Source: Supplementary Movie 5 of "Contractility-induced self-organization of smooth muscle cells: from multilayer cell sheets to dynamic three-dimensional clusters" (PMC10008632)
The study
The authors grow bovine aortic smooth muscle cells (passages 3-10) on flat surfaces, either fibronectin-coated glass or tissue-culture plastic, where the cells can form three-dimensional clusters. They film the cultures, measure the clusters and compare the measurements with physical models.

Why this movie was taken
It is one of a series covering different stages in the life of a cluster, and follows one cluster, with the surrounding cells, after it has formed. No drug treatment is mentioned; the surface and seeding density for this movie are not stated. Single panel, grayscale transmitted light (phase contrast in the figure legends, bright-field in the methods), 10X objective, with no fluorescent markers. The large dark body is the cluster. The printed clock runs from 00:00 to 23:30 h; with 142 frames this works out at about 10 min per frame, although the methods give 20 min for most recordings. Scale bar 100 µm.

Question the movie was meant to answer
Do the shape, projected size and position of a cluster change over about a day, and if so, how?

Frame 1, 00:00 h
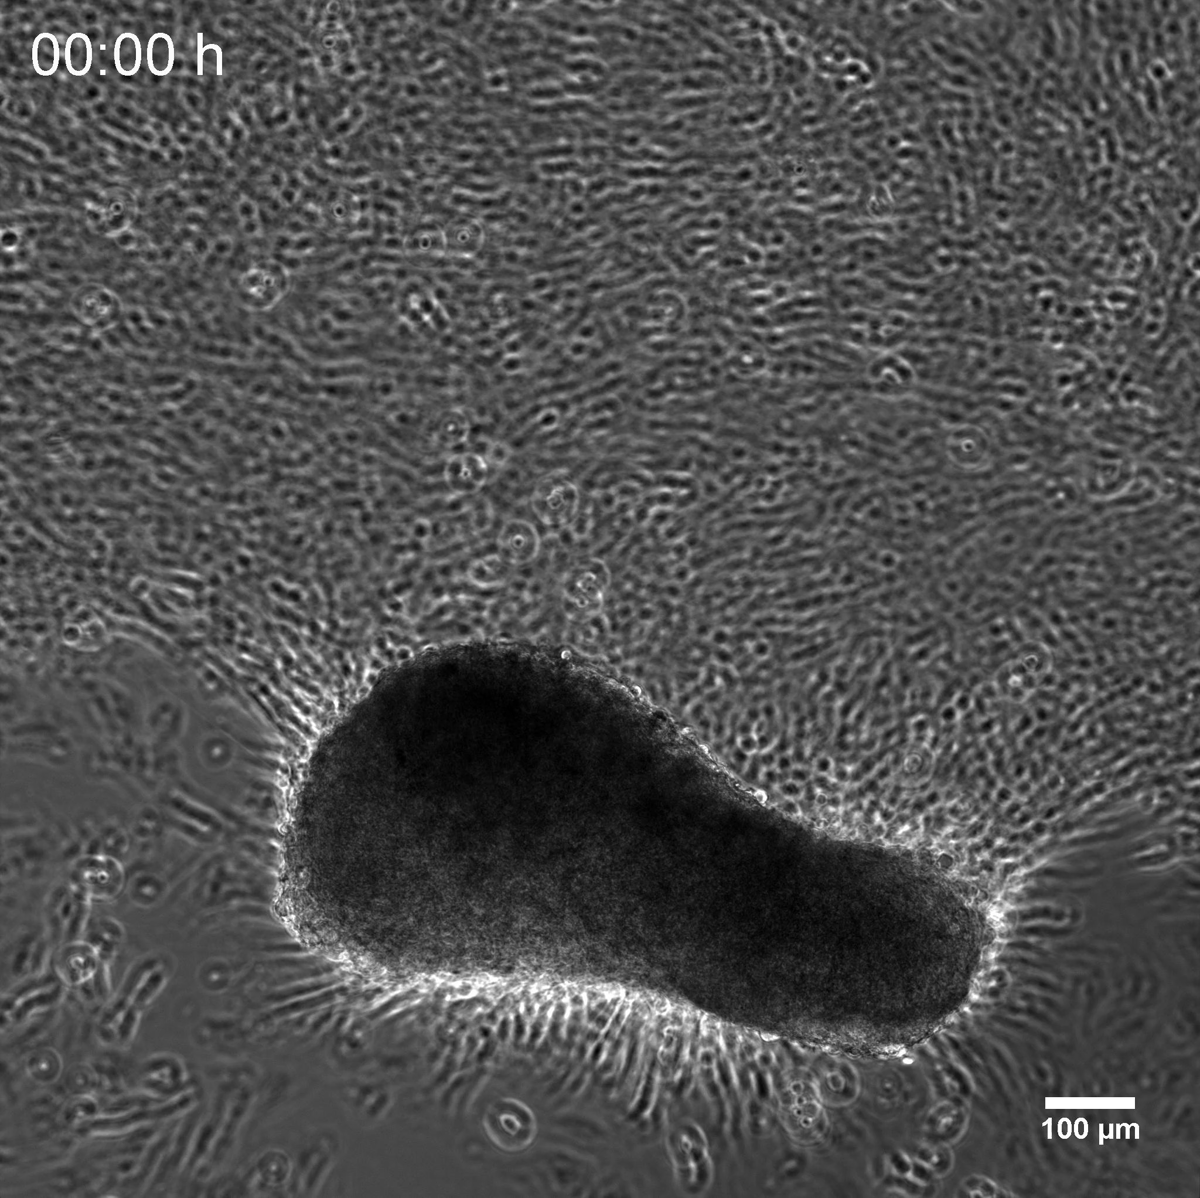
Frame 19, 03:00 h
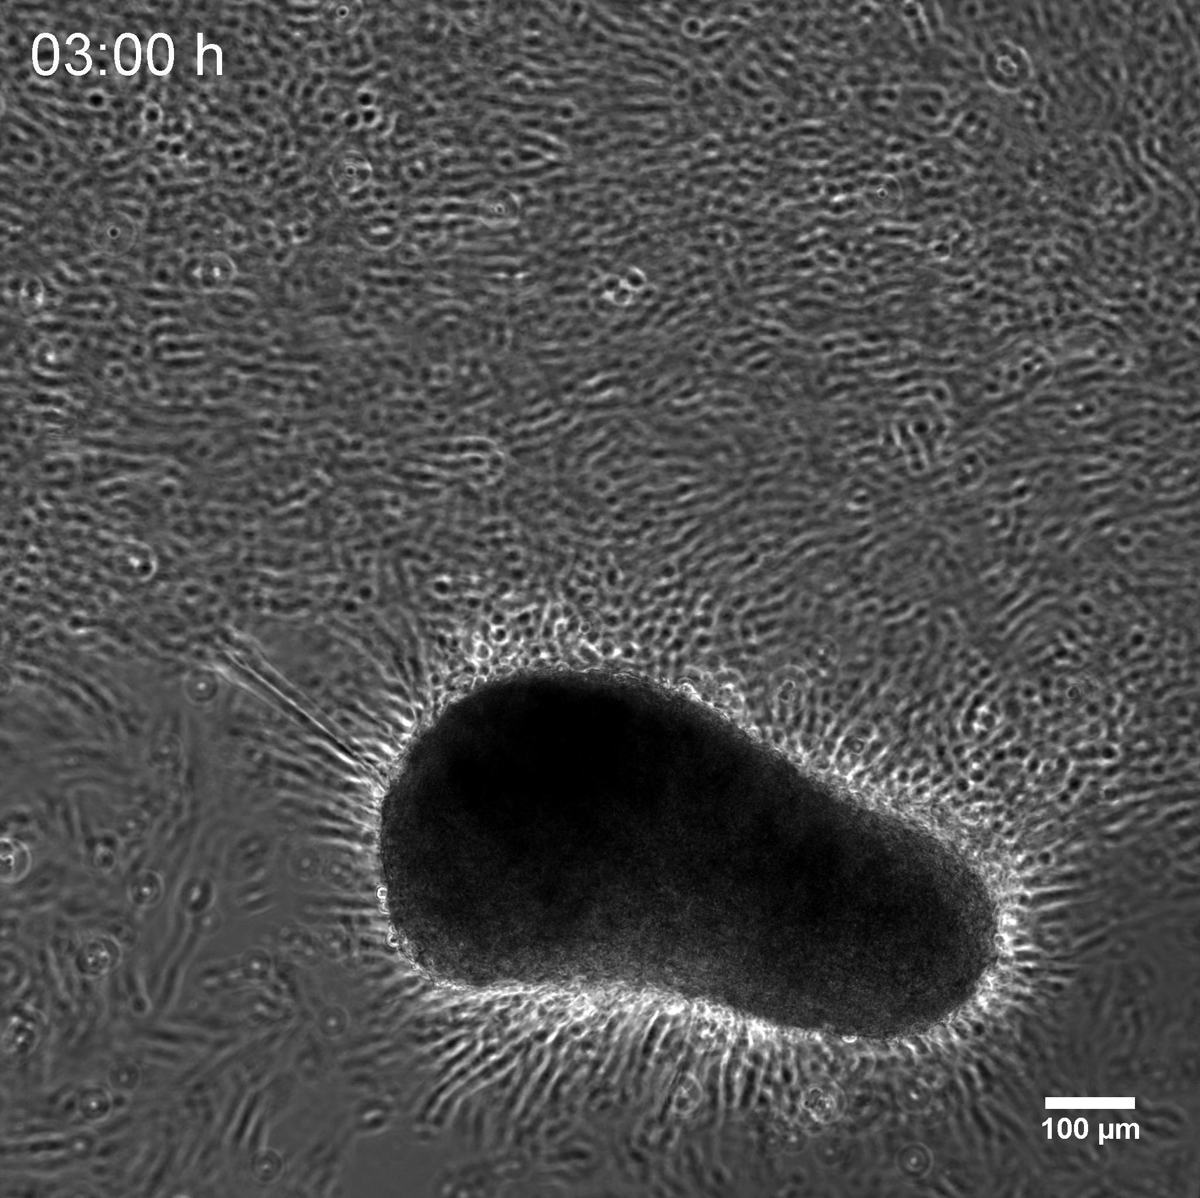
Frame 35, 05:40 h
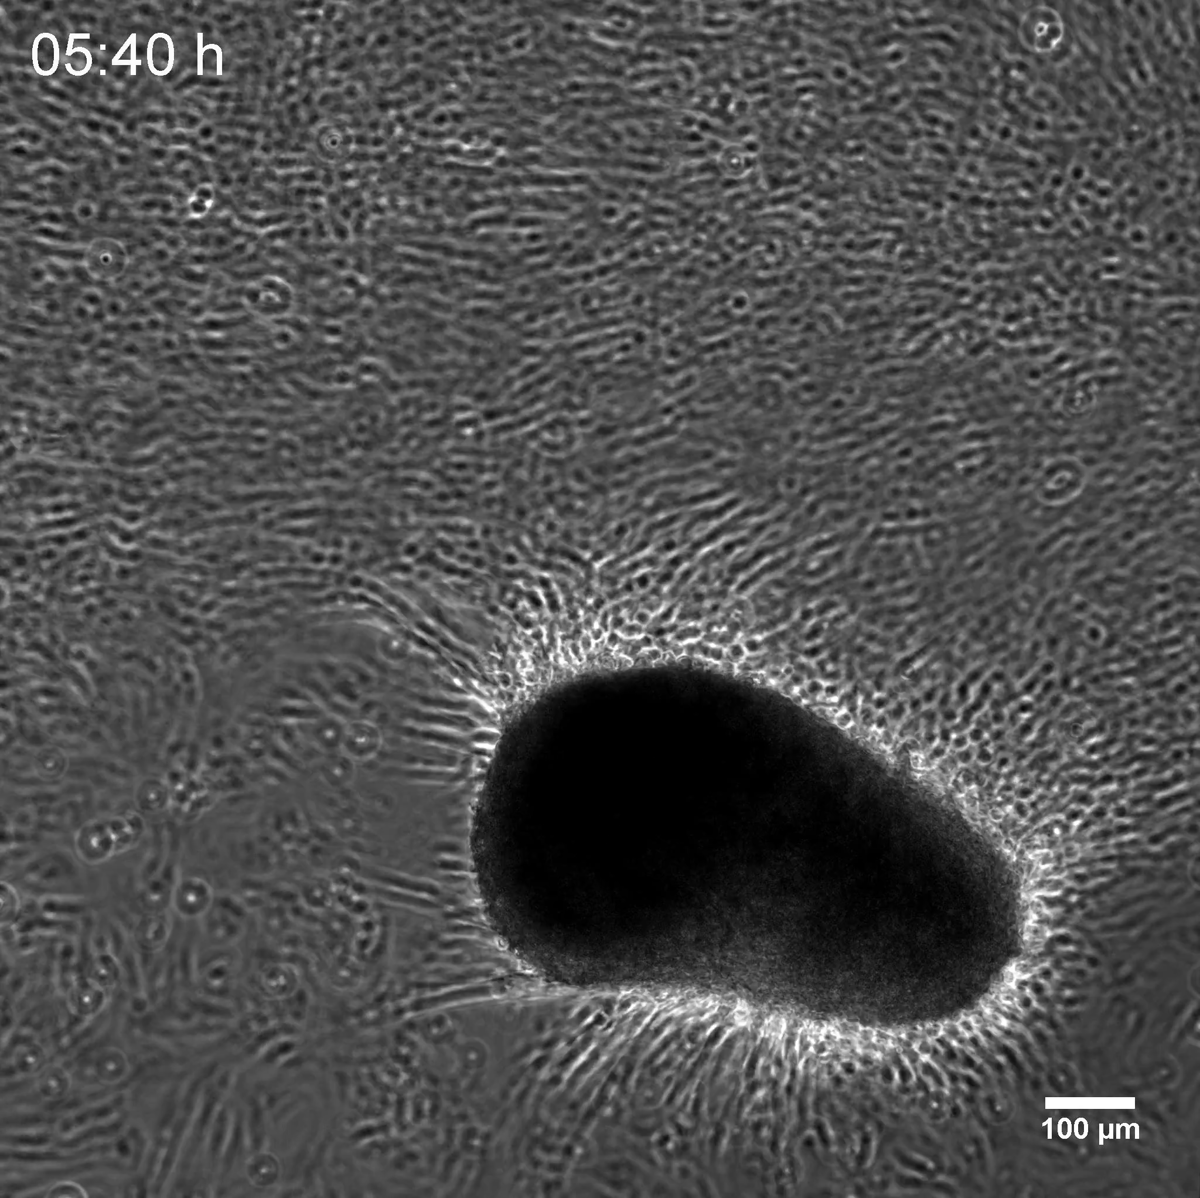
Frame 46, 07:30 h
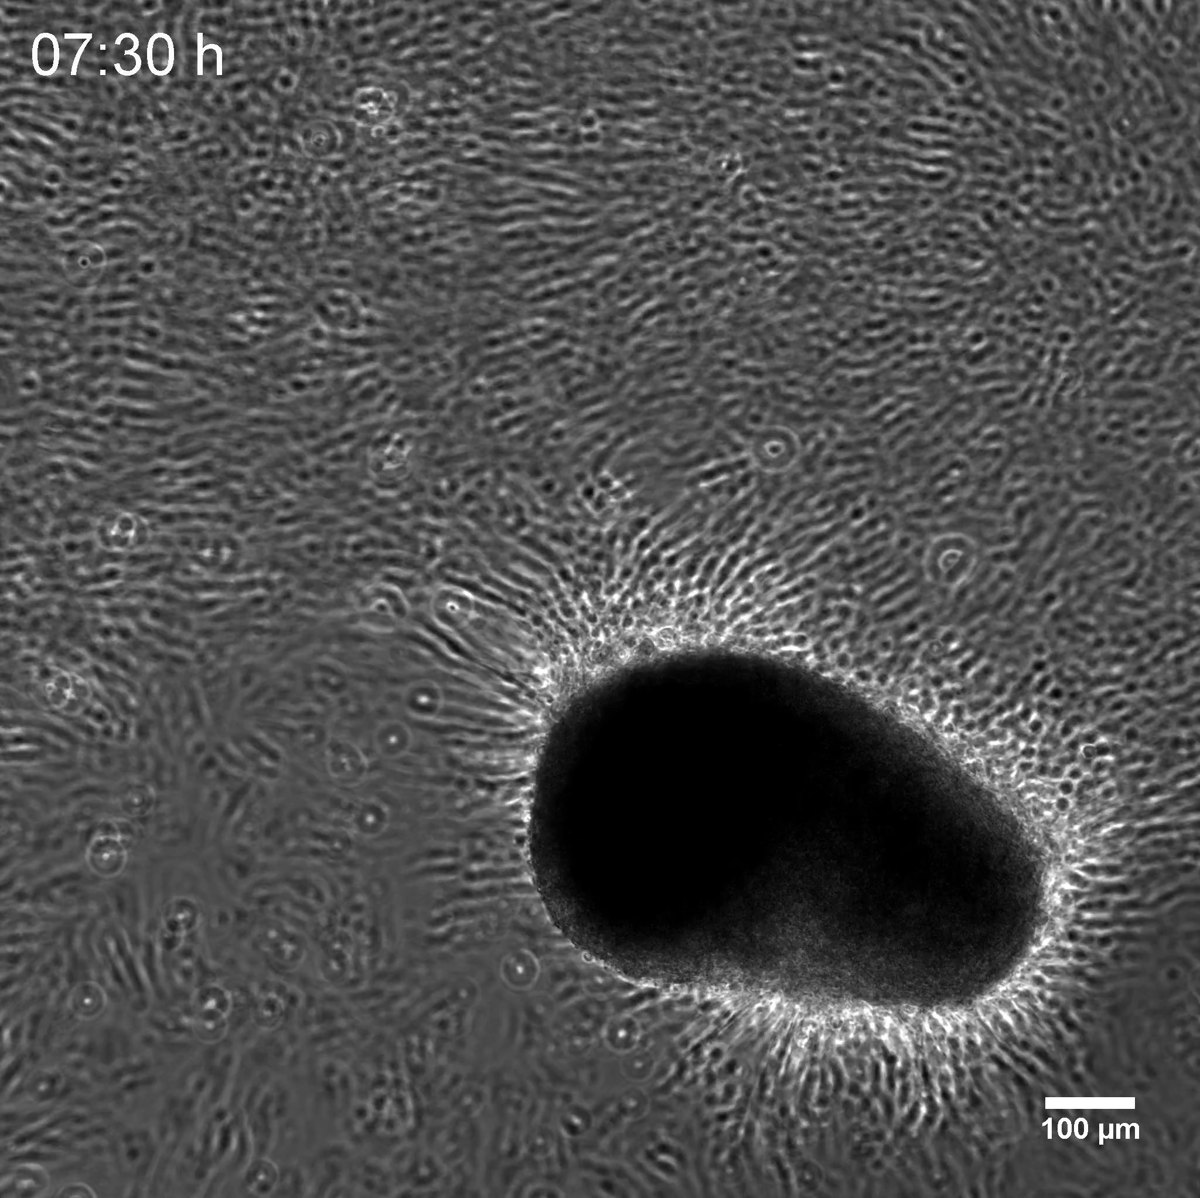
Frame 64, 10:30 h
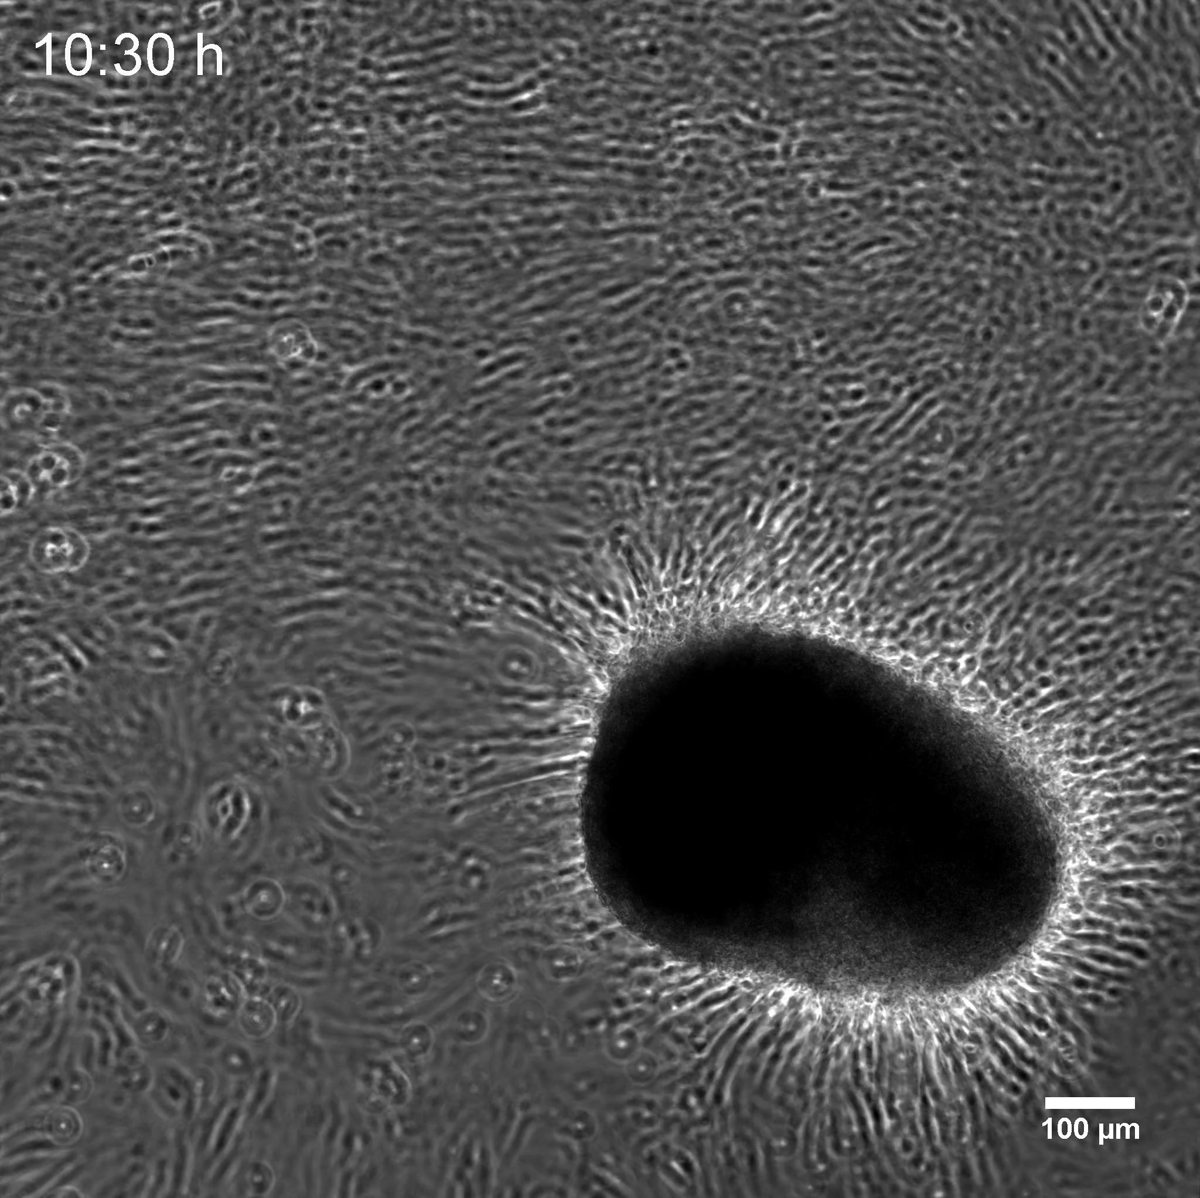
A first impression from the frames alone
The two flanks swap border type, and the cluster then moves toward the fringed one. Frames show: at 00:00-00:40 h the sheet-facing border at the waist is crisp, with bright specks and few organised radial cells, while the far flank carries a dense bright radial fringe. Over the next 5 h the sheet side gains a bright layer of cells and then a radial fan, and its border blurs. By 16:00 h the far flank is the crisp, speckled, sparsely attached one. In the first 3 h the lobe's sheet-facing border backed away from the sheet; sheetward travel appears only after the fan is organised. Inference: a crisp border marks unanchored or freshly released surface and a fringe marks mechanical coupling. The sheet would then have had to reconnect to the cluster before it could pull it, which would explain the long delay before sheetward motion.

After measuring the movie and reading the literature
Muscle-cell cluster lurches as one side lets go
A clump of smooth muscle cells creeps toward a dense cell layer and then lurches that way just as the stretched cells on its other side let go; a similar let-go and lurch is seen in two other movies of the paper, while the idea that the layer first had to reconnect to the clump is not borne out.

No force or adhesion was measured and nothing was perturbed, so every causal statement here is inference.

A cluster of smooth muscle cells lies at the edge of a dense cell sheet. The first reader saw its flanks exchange border type and proposed that the sheet had to reconnect before it could pull.

The end states are real. At first the waist facing the sheet is crisp and the far flank fringed, with fringe contrast 34 against 46; by 16 h it is 34 against 14 the other way, and the far border is nearly bare. Stage drift, splices and global focus do not explain this.

The path between is not a swap. The sheet side gains fringe for 12 h until the flanks match; then the far fringe collapses in about two hours. The early retreat is confined to the lobe, while the border near the waist advances about 60 um, as expected of rounding up. Sheetward drift begins by 4 h, before sheet-side radial alignment rises at 9-10 h.

The fast move is ordered: speed climbs from 12.3 h, far-side cells become more radial, their fringe weakens from 14.0 h, and its steepest loss and the 93 um/h speed peak fall in adjacent frames. A large step coincides with collapse of the trailing fringe in 3 of 3 cases examined: here, in Movie 9 (133 um/h) and, by eye, in Movie 7. The last two may be the same pair of clusters. Movie 6 never exceeds 23 um/h, though a small gap opens behind it as it moves.

My reading is a tug-of-war that release amplifies. Against it, motion accelerates before the averaged fringe weakens in both measured cases, so detachment may be a consequence as much as a cause. A bare flank alone does not keep the cluster fast: speed falls after 16.5 h while the flank stays bare. Only one of this movie's three speed peaks was tested. Reconnection repeats in 0 of 3 tracked movies, but here sheet-side contrast does lead speed (rho 0.92 at 2 h), as does alignment at 4 h (0.72), so a contribution stays possible.

The source paper holds most of this. Fig. S5 shows this cluster's trajectory, matching velocity peaks and the pull of the denser side; Notes 1 and 4 invoke contraction imbalance; Fig. S3 marks stretched cells opposite the motion; Fig. S4 shows tear-off; the reviewer reply describes anchors detaching. Fig. 1, Figs S6 and S7 were not viewed. Seven searches found nothing closer. What remains new is the timing: the 16 h peak coincides with loss of the far anchors.

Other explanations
1. Reconnection (first reader): the sheet side had to re-couple before it could pull. About 10% as main cause of the delay. For: sheet-side contrast rises 34 to 47 before the fast phase; sheet-minus-far contrast correlates with sheetward speed (0.76 overall, 0.82 to frame 84, 0.92 with contrast leading by 2 h). Against: smoothed, trending series from one cluster; alignment difference 0.11 (0.04 to frame 84) at zero lag, although 0.72 with a 4 h lead, which is partly in its favour; pooled sectors give contrast 0.34, sharpness -0.19, alignment -0.12; drift starts before the fan; sheet and cluster already touch at frame 1; Movie 9 moves with no prior leading-side gain.
2. Growing sheet pull alone, with far detachment a passive consequence: about 15%. For: acceleration precedes fringe loss in both measured clusters. Against: peak speed falls within one frame of steepest loss, and speed falls again once the recoil is over. Decisive test, not possible here: cut the far anchors early, or map traction.
3. Early backing-away is rounding up, not release: about 80% for that part. Lobe top retreats while the border near the waist advances and the left end retracts (x 300 to 399 in 22 frames).
4. Height or focus: the cluster darkens and thickens. Probably contributes to early loss of sheet-side speckle; does not explain loss of cells and bare substrate on the far flank.
5. Stage drift: rejected.

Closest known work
Nearest paper opened: PMC10008632, the source. Same cluster, same sheetward pull, same velocity peaks, same anchor-detachment principle. What is left as new: the coincidence in time of the 16 h velocity peak with collapse of the far fringe, and the order drift, far-side alignment, release, peak. Abstract openings only, not opened: PMC11285874, flows in spreading adherent aggregates driven with surface-tension and pressure gradients, no anchor release seen; PMC8786814, theory of cohesive clusters on a stiffness gradient, not a cell-density boundary; PMC8514103, RAS monolayers contracting into aggregates, no translocation seen. Seven searches found no paper on released-flank steps of smooth muscle clusters, but the search covers titles and abstracts only.

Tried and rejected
First outline (threshold 48) cut off the translucent far lip; revised mask used instead. Radial alignment scored close to the border was dominated by the edge halo and gave negative values on a visibly radial fan; re-scored at 25-95 px with local normalisation. First drift script failed and first perimeter script returned nothing; both redone. Edge sharpness as a general sign of release rejected: both flanks sharpen together at 15-17 h. Movie 7 speed at frame 3 is a segmentation switch and its lead/trail contrasts were discarded. Movie 6 as a clean negative rejected on rechecking a check. A claim that all speed peaks are rupture events withdrawn: only 1 of 3 in this movie was tested.

